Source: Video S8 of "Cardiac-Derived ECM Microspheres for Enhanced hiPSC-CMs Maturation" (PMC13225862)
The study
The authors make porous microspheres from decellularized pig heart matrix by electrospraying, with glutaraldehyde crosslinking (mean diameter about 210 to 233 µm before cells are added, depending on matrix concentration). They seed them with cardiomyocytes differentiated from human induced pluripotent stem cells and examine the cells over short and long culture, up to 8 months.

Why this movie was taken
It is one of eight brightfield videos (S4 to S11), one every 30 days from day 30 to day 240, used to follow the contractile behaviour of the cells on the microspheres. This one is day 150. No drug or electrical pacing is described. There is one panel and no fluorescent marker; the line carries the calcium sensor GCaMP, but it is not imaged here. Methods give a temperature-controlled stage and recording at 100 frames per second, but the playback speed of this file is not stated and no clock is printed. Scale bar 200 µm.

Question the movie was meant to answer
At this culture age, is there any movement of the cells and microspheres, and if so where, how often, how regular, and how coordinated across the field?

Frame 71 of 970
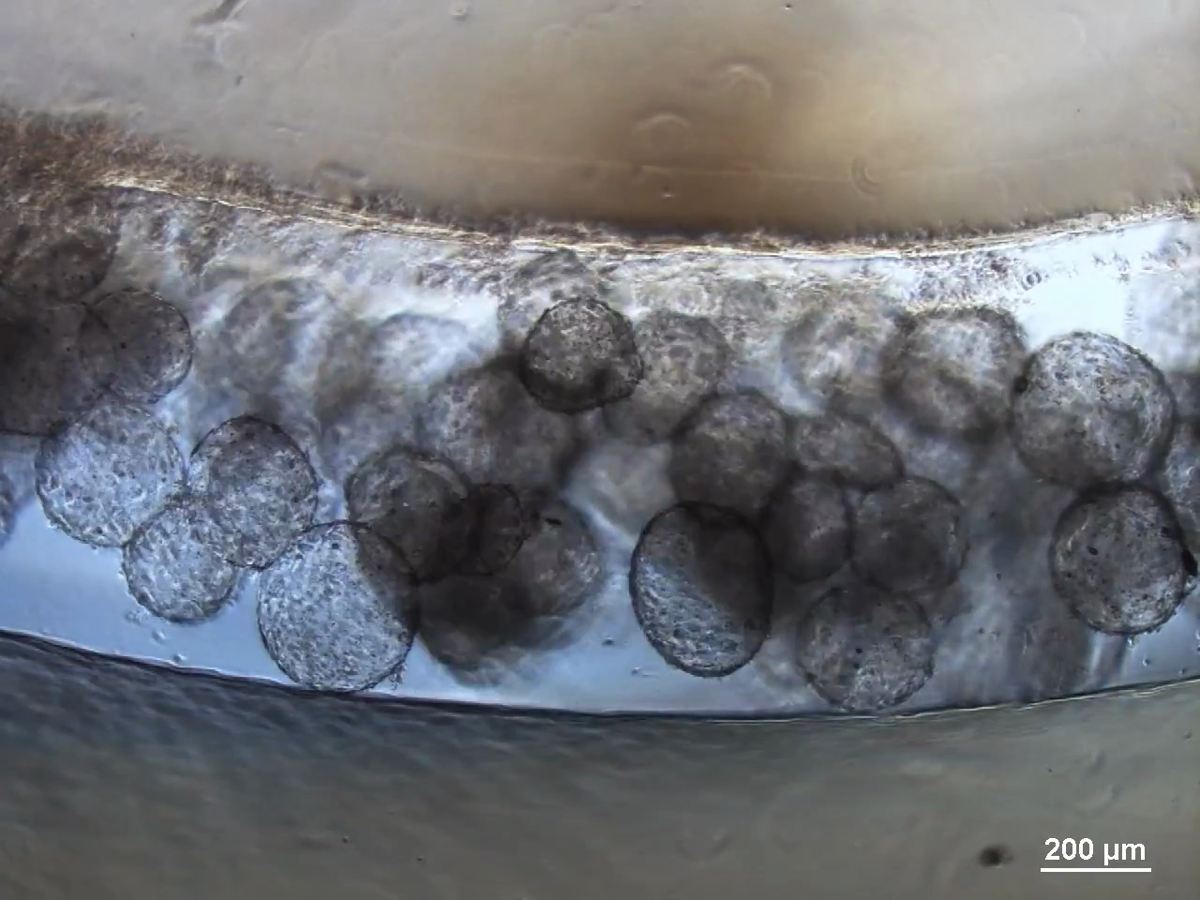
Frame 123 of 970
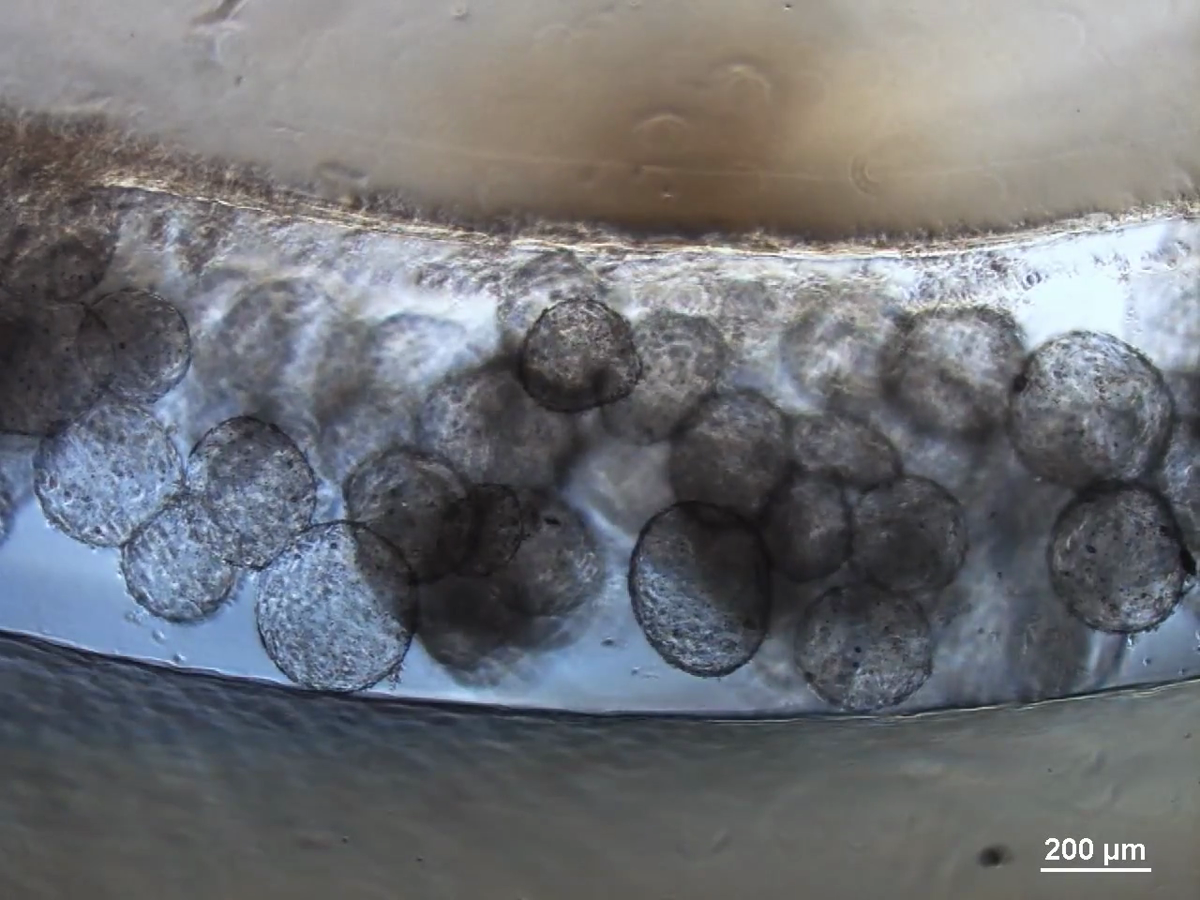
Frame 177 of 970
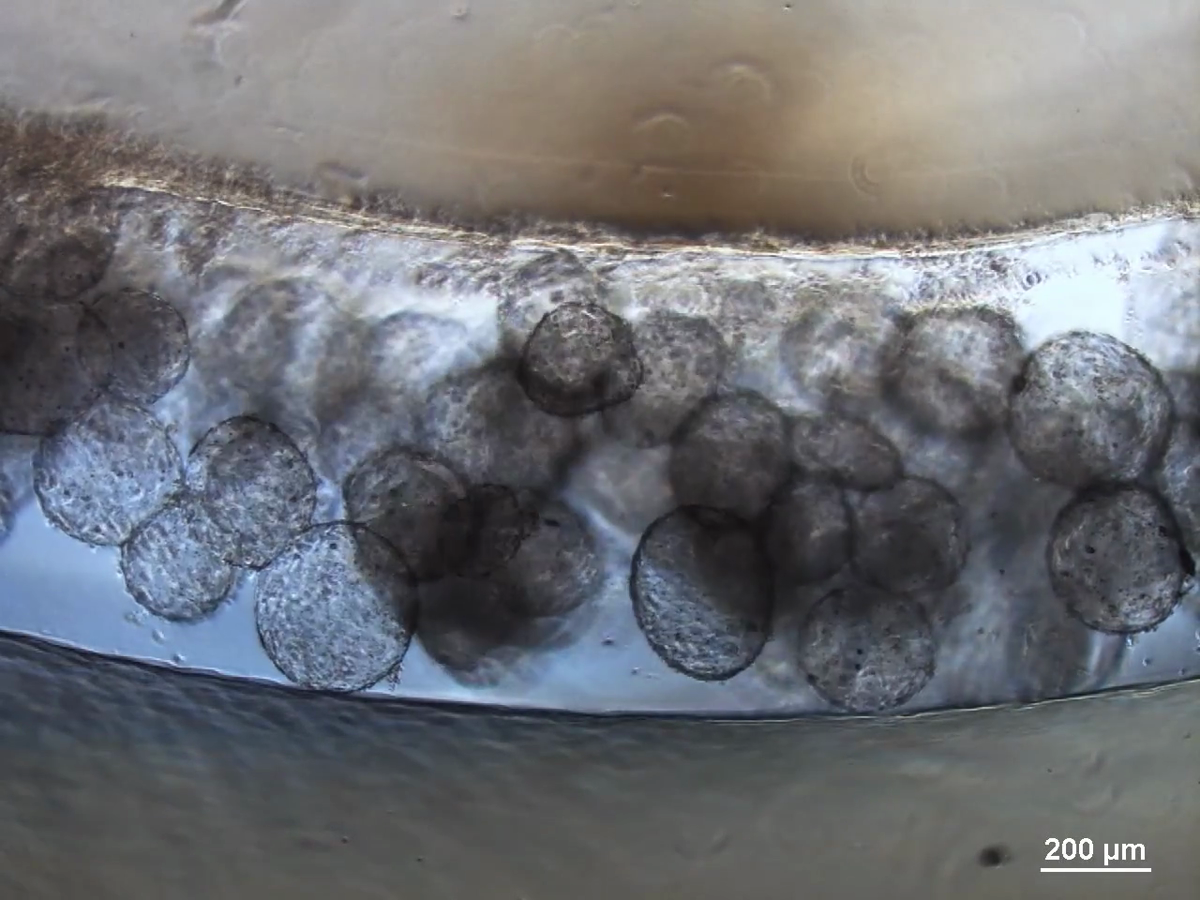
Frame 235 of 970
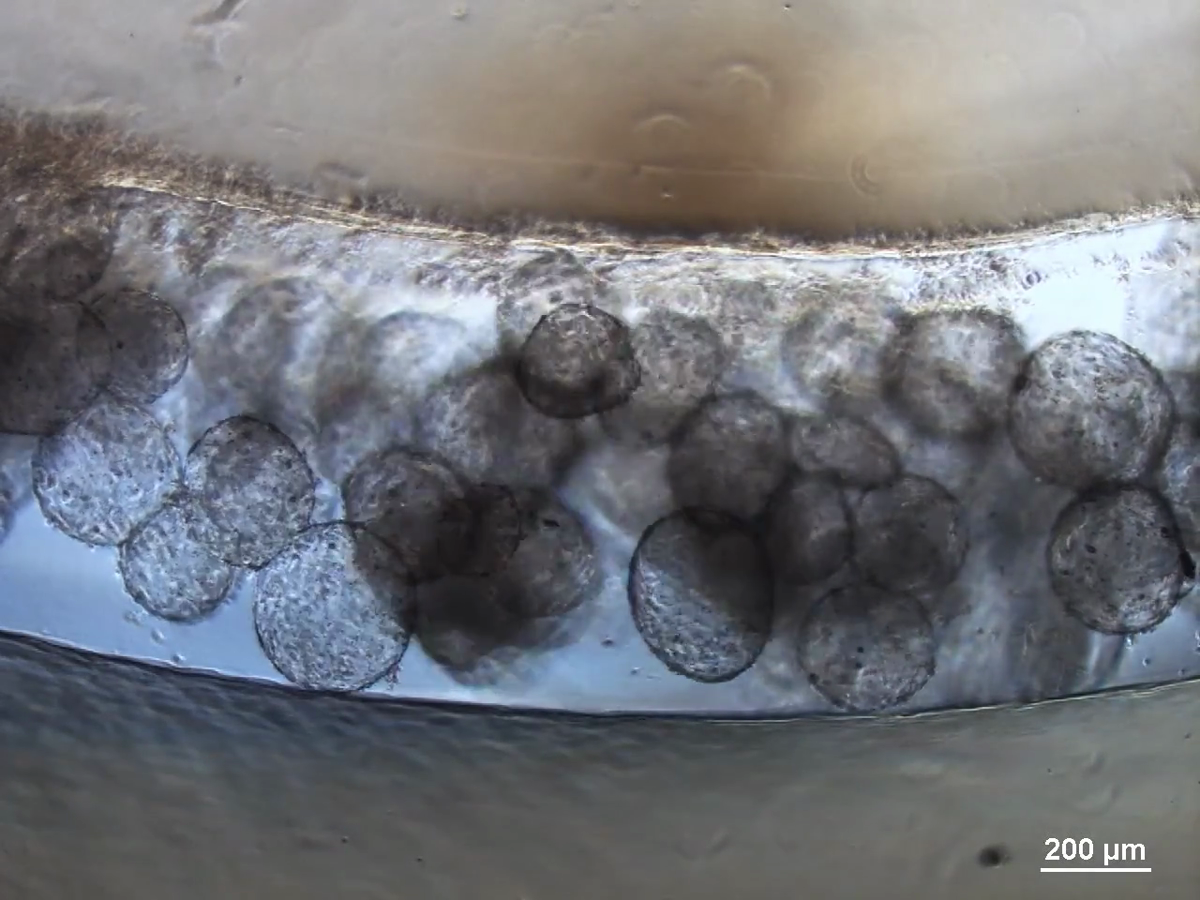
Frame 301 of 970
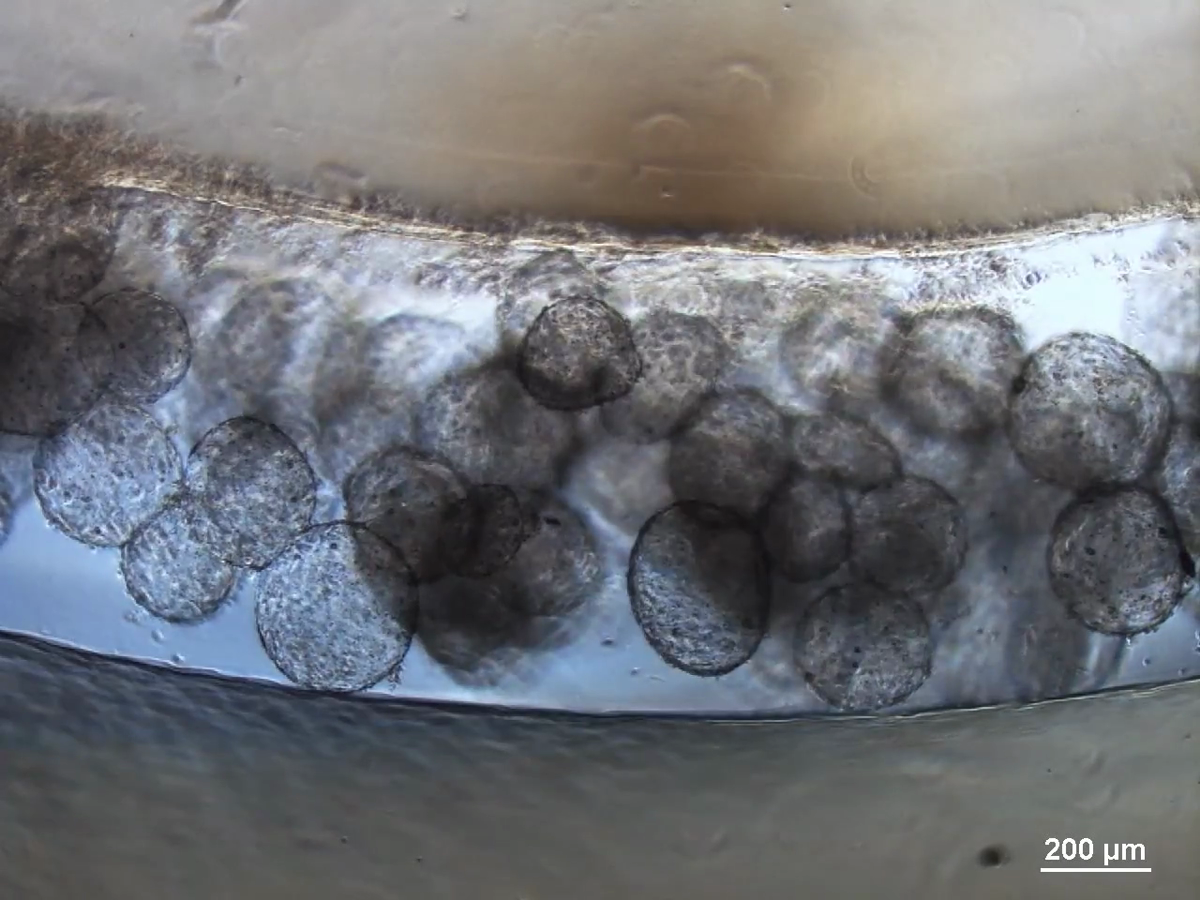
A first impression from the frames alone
Two beating sites with one-way capture: the slower centre triggers the faster right side, never visibly the reverse. Seen: the far-right pair contracts alone near frames 62, 83, 199, 223, 451, 475, 500, 529, 554, 578, 601, 723, 749, 871 and 895 while central beads rest. At other times it follows central beats by about 1.5 to 4 frames (for example 263, 288, 317, 345, 397, 619, 645, 787, 815, 845, 935, 967). The right-to-centre lead wanders from 3 to 9 frames, so one wave conducted from the right does not fit. Established: in well-coupled heart tissue the faster site normally drives the slower. Here the site with the shorter free-running interval (about 24 frames against about 28) is the one that gets captured. Inference: this resembles a parasystolic focus with conduction that works in one direction. A large central tissue mass may be too great a load for the small right-hand source to excite, while the large centre easily excites the small right side.

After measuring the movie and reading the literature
Slower heart-cell cluster resets a faster neighbour
In one clip of a 150-day culture of human heart cells on matrix beads, a pair of beads at the edge of view beats faster than the main cluster, and 5 of 7 main-cluster beats that fell midway through the pair's cycle set off an early beat in the pair, while any effect in return is weak and unproven.

What cannot be settled comes first. This is one brightfield clip of one field. Whether the link is electrical or mechanical, and why it is asymmetric, cannot be tested here. The strict claim that the right side never triggers the centre met a test that leans against it.

The movie shows two beating territories among beads joined by heart cells. The left and central beads contract together 35 times, every 27.9 frames. A pair at the right edge contracts 40 times, with a natural interval near 24 frames. In 15 of its 40 beats it contracts while the centre still rests, as the first reader listed.

The centre resets the right pair. Of 7 central beats falling 8.4-16 frames after a right beat, 5 were followed 2-5 frames later by an early right beat, leaving right intervals of 13-19 frames. Of 12 central beats falling earlier, 10 did nothing and 2 were near-simultaneous. The change lies near 8.5-9 frames, with overlap, as expected if the right tissue must recover first. The evoked beats are true contractions, 0.46-1.10 of a solo beat in its own motion pattern, while 8 central beats that evoked nothing tugged the pair by only 0.02-0.25.

The reverse effect is weak or absent. In 7 of 15 solo right beats no central beat followed for 8.5 frames or more, and central intervals average the same with and without them. The other 8 led by 3.6-6.2 frames and are ambiguous. When the right beat fell 17-21.5 frames into the central cycle, 3 of 10 central intervals were unusually short, against 0 of 21 without such a beat (p=0.027, cut-off chosen afterwards). Strong asymmetry is therefore well supported; 'never the reverse' is not.

The interpretation is partly supported. A faster focus reset by the main mass resembles modulated parasystole, already modelled with human stem-cell spheroids in PMC12900431. Load mismatch is plausible (PMC6864514) but untested, since the right territory runs out of frame. Stretch is a serious rival, because spheroid pairs can synchronize by contact alone (PMC8313529).

None of five other movies showed a second rhythm, but only day 240 is long enough to be a fair test. Figure 6A plots both sites, apparently from this recording; the passages read describe regular, synchronized mid-stage beating and no second rhythm. Figure 5 does not address it. The plotted axis and Figure 6B differ twofold in rate, so I quote frames. What is left as new is one unstimulated example, and a caution that one average beat rate can hide two rhythms.

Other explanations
1) Asymmetric two-way coupling, the right occasionally advancing the centre: for, 3 of 10 short central intervals against 0 of 21, p=0.027, post hoc; against, 7 of 15 clear failures, and among the 8 close leads 3 ended short and 3 ended long (over 29) central intervals. 35%; compatible with the main reading but not with 'never'.
2) Stretch from the large centre triggers recovered right tissue: fits the asymmetry, and paired spheroids can synchronize by contact alone (PMC8313529). The tug on the right is small but not zero. 25-30%.
3) Hidden driver out of frame feeding both: the right pair is cut by the frame edge. 10%.
4) Symmetric strong two-way coupling, or one wave from right to centre: simulated two-way coupling predicts 38-41 central beats (observed 35) and no short right intervals. 3%.
5) Passive tug misread as capture: 0.02-0.25 against 0.46-1.10. 3%.
6) Independent oscillators: no short right intervals in simulation (observed 4), and shuffling gives 0.28 against 0.66. 2%.
For the cause of asymmetry, load mismatch competes with unequal excitability or poor local coupling; the right territory's size beyond the frame is unknown.

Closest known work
Nearest: PMC12900431 (opened, passages read): phase response curves of hiPSC-CM spheroids and a modulated-parasystole model where the main rhythm resets the focus and not the reverse. Same logic and cell type; there the stimulus is optogenetic and the two-pacemaker part is patient data and models. Left as new: two unstimulated sites in one bead tissue, seen in one clip.
PMC8313529 (opened, passages): two hiPSC-CM spheroids at 0.86 and 1.54 Hz overtake each other, then synchronize through mechanical contact alone. Closest to the mechanical rival; no directional response in the passages read.
PMC6864514 (opened, passages): small pacemaker spheroids often fail to drive a larger myocyte sheet (source-sink mismatch). Same proposed cause; engineered rat cells.
PMC11263024, PMC4533242, PMC12666964: search abstracts only, not opened.

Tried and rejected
Whole-field correlation at the peak (captured against solo 0.29-0.96) was muddied by central motion; replaced by projection with non-evoking central beats as control. Averaging all cycles with a solo right beat (p=0.65) hides phase, so a phase-conditioned test was added; it leaned against strict one-way block. A sharp capture threshold was dropped as a strong claim: it rests on 7 beats, with captures and failures overlapping at 8.5-8.9 frames and 2-frame sampling. Refractory time in seconds and conduction speed not claimed.

